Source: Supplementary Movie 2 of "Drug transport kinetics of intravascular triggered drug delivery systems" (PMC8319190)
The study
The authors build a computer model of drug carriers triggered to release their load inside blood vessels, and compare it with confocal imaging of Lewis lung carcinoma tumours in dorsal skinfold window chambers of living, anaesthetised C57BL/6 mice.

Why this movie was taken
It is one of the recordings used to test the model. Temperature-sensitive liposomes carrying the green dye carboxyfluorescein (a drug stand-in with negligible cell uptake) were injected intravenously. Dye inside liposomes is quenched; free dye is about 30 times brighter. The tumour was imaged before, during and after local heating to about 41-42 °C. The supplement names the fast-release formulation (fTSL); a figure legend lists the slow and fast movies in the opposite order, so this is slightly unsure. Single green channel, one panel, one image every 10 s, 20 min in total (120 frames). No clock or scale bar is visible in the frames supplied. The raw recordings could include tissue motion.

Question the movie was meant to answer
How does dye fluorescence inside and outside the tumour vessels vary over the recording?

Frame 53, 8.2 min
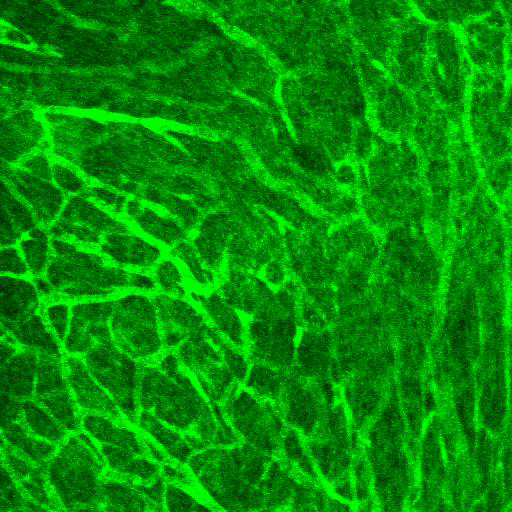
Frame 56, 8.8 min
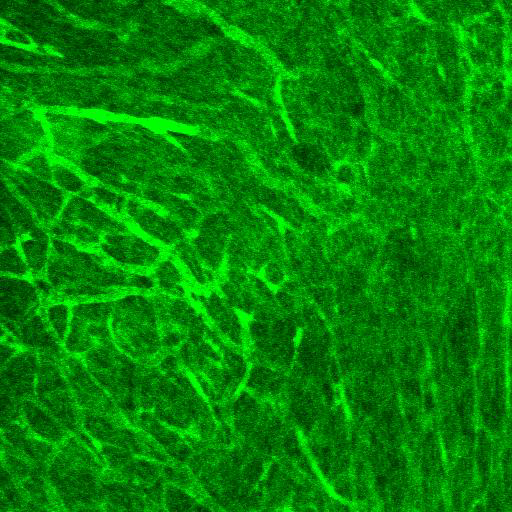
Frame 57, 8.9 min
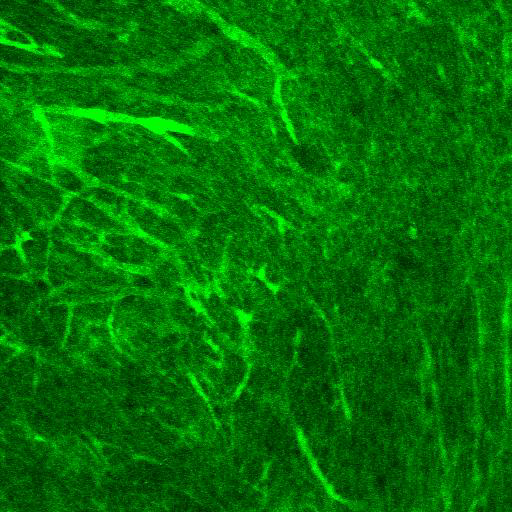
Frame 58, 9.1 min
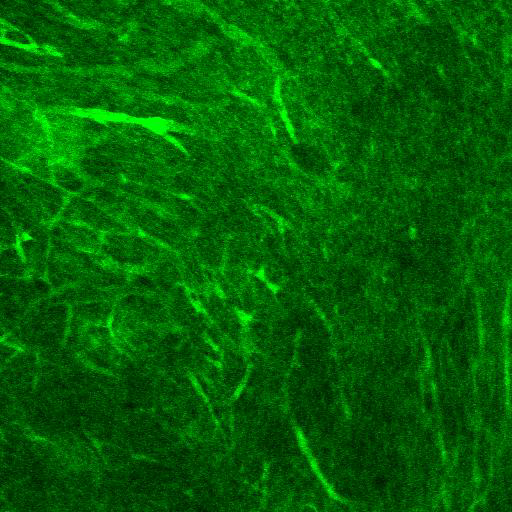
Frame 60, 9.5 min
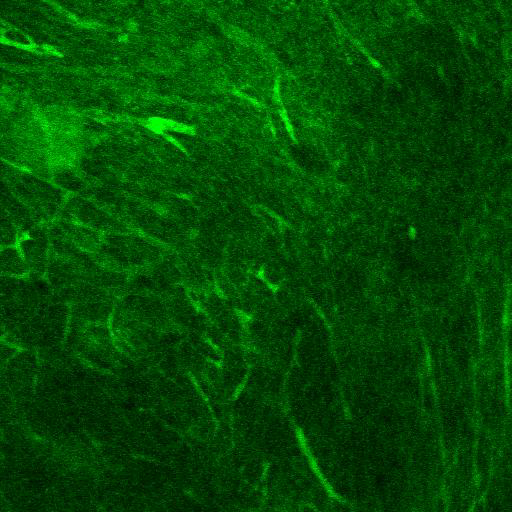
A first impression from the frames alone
One focal patch fills late, clears about half as fast as the other tissue and outshines its own vessels. Seen: a faint patch emerges around the Y junction by about 7.9-8.2 min. It barely falls while nearby lumens and islands drop at 8.9-9.5 min. From about 10.7 min to the late tail it is the brightest region. As it fades, the same Y junction reappears inside it as a star-shaped streak. The notes estimate a half-time near 2.5 min, against about 1 min elsewhere. Inference: a leaky junction with a pool of extravasated carboxyfluorescein fits best, because the patch is centred on a vessel branch and lags its lumen. A filled initial lymphatic, a heat-induced microbleed or a slowly flushed sinus could also do this. It is the only such site in the field, so drug delivery may be dominated locally by rare hot spots that a uniform-permeability model would average away.

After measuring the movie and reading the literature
A sharp-edged tissue pocket holds dye longest
In one tumour, after heating stopped, one patch of tissue about a tenth of a millimetre wide lost its dye two to three times more slowly than the tissue around it, but it began filling at an ordinary rate and kept a fixed outline, so it looks more like a bounded pocket that holds more dye than like a leaking vessel.

What cannot be tested comes first: this is one patch in one movie of one animal, with no depth stack, large tracer or lymphatic label. The other two movies cannot show whether it recurs, since one never washes out and the other lasts two minutes.

The patch itself is real. Around a Y-shaped junction, an area of about 85 x 115 um goes on gaining dye while neighbouring islands level off, then loses it with a half-time of 2.7-2.8 min against 0.7-1.2 min in islands. In lumen-suppressed blocks its half-fall, 3.3 min, was matched by no block elsewhere. Tissue movement was small and patch tissue unsaturated.

Some details need correcting. The junction vessel stays brighter than the patch in every averaged window, so the patch outshines only a vessel that leaves it. It is the brightest area for only part of washout. A second island also fills late, but clears normally.

The leaky-junction reading fits poorly. Carboxyfluorescein is small and moves both ways across the wall. In the authors' exchange equation, a leakier wall speeds filling and emptying alike. The patch began filling at an ordinary rate, reached a high level and emptied slowest. In simulation, threefold permeability shortens the half-fall, while doubled accessible volume lengthens it and raises the plateau. With four different vessel inputs, fitted influx was below the neighbours' median in 6 of 6 patch blocks. The outline also stays put.

Two results cut the other way. The patch's late rise is steeper than 99.8% of the field, and a roughly twofold rise in exchange at frame 46 improves its fit. Neighbouring tissue prefers the same step, so this is not evidence for a leak at the patch, but a late leak that reseals is not excluded.

I favour a bounded compartment holding more dye, perhaps loose tissue or fluid above or below the vessel (inference, about 50%). Slow local flow is the best rival, because the adjoining long vessel also emptied late.

The wider claim that such sites dominate delivery fails for this field: the excess is 2.0-2.5% of signal. The authors print the patch without comment in Fig. 4b at 11 min and analyse segment means. Uneven delivery within tumours is established. I found no report of such a bounded slow pocket, in a limited search of open papers.

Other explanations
1. Leaky junction (first reader): about 15%. For: centred on a branch; steepest late rise (99.8th percentile) and a fit improved by a late step in exchange. Against: the same step suits the neighbours, initial slope is ordinary, exit is slow where raised PS predicts fast exit, and the edge does not spread. A late leak that reseals, or liposomes leaking into a confined space, is not excluded.
2. Local low perfusion or stasis: about 18%. For: the long vessel and bulb beside the patch kept dye to frames 59-60 while right-hand lumens fell at 56-58; slow-clearing quadrant. Against: the junction lumen fell sharply at frames 57-59 (218 to 179), and tissue beside the same long vessel cleared at about 1 min; patch exit remains low when the long vessel is used as input. It could act together with the best explanation.
3. Out-of-plane wide vessel, sinus or initial lymphatic: about 10%. For: fixed outline. Against: no tubular shape, no early filling and no liposome signal before heating (about 2 grey levels). A lymphatic cannot be ruled out.
4. Bleed: about 4%. Weakly tested; no bright outline persists at the end.
5. Imaging artefact (drift, focus, saturation, scan-zoom photodamage): about 3%. Edges have tissue-like spurs and tissue did not jump; the near-rectangular shape keeps earlier zoom scanning from being fully dismissed.

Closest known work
Nearest: PMC8319190 (source; opened): same recording, patch printed in Fig. 4b; supplies the exchange model that argues against a leak. Left as new: only that this patch is bounded, and slow to empty despite ordinary early filling (one site); the authors report means.
PMC8534089 (opened, passages): same method, CF liposomes in B16BL6; heat causes liposome extravasation through reversible gaps, haemorrhage mentioned. Differs: no focal retained CF patch in the passages read.
PMC9607095 (opened, passages): Rotterdam review; liposome extravasation minimal and very heterogeneous, and released drug diffuses back to blood after heat stops. Differs: no bounded slow pocket in the passages read.
PMC9856714 (opened, passages): review stating that perfusion and transit time vary spatially and make delivery heterogeneous. No local washout map in the passages.
PMC8824668 and PMC10887035 (not opened, abstracts only): drug clearance from extravasated TSL under mild heat; extravasation under acoustic cluster therapy.

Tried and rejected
Fitting the rise alone: exit rate hit its lower bound in many regions, so uninformative. Compact-bright-spot detector in other movies: dominated by vessel clusters. Raw retention maps without lumen suppression: contaminated by liposome-filled vessels and slow upper-left tissue, replaced by percentile-filtered blocks. My earlier statement that no change in exchange is needed: dropped, since a step at frame 46 fits better, though equally in neighbours. Claim that rare hot spots dominate delivery: rejected for the whole field, as patch excess is 2.0-2.5% of field signal at frames 69 and 80.

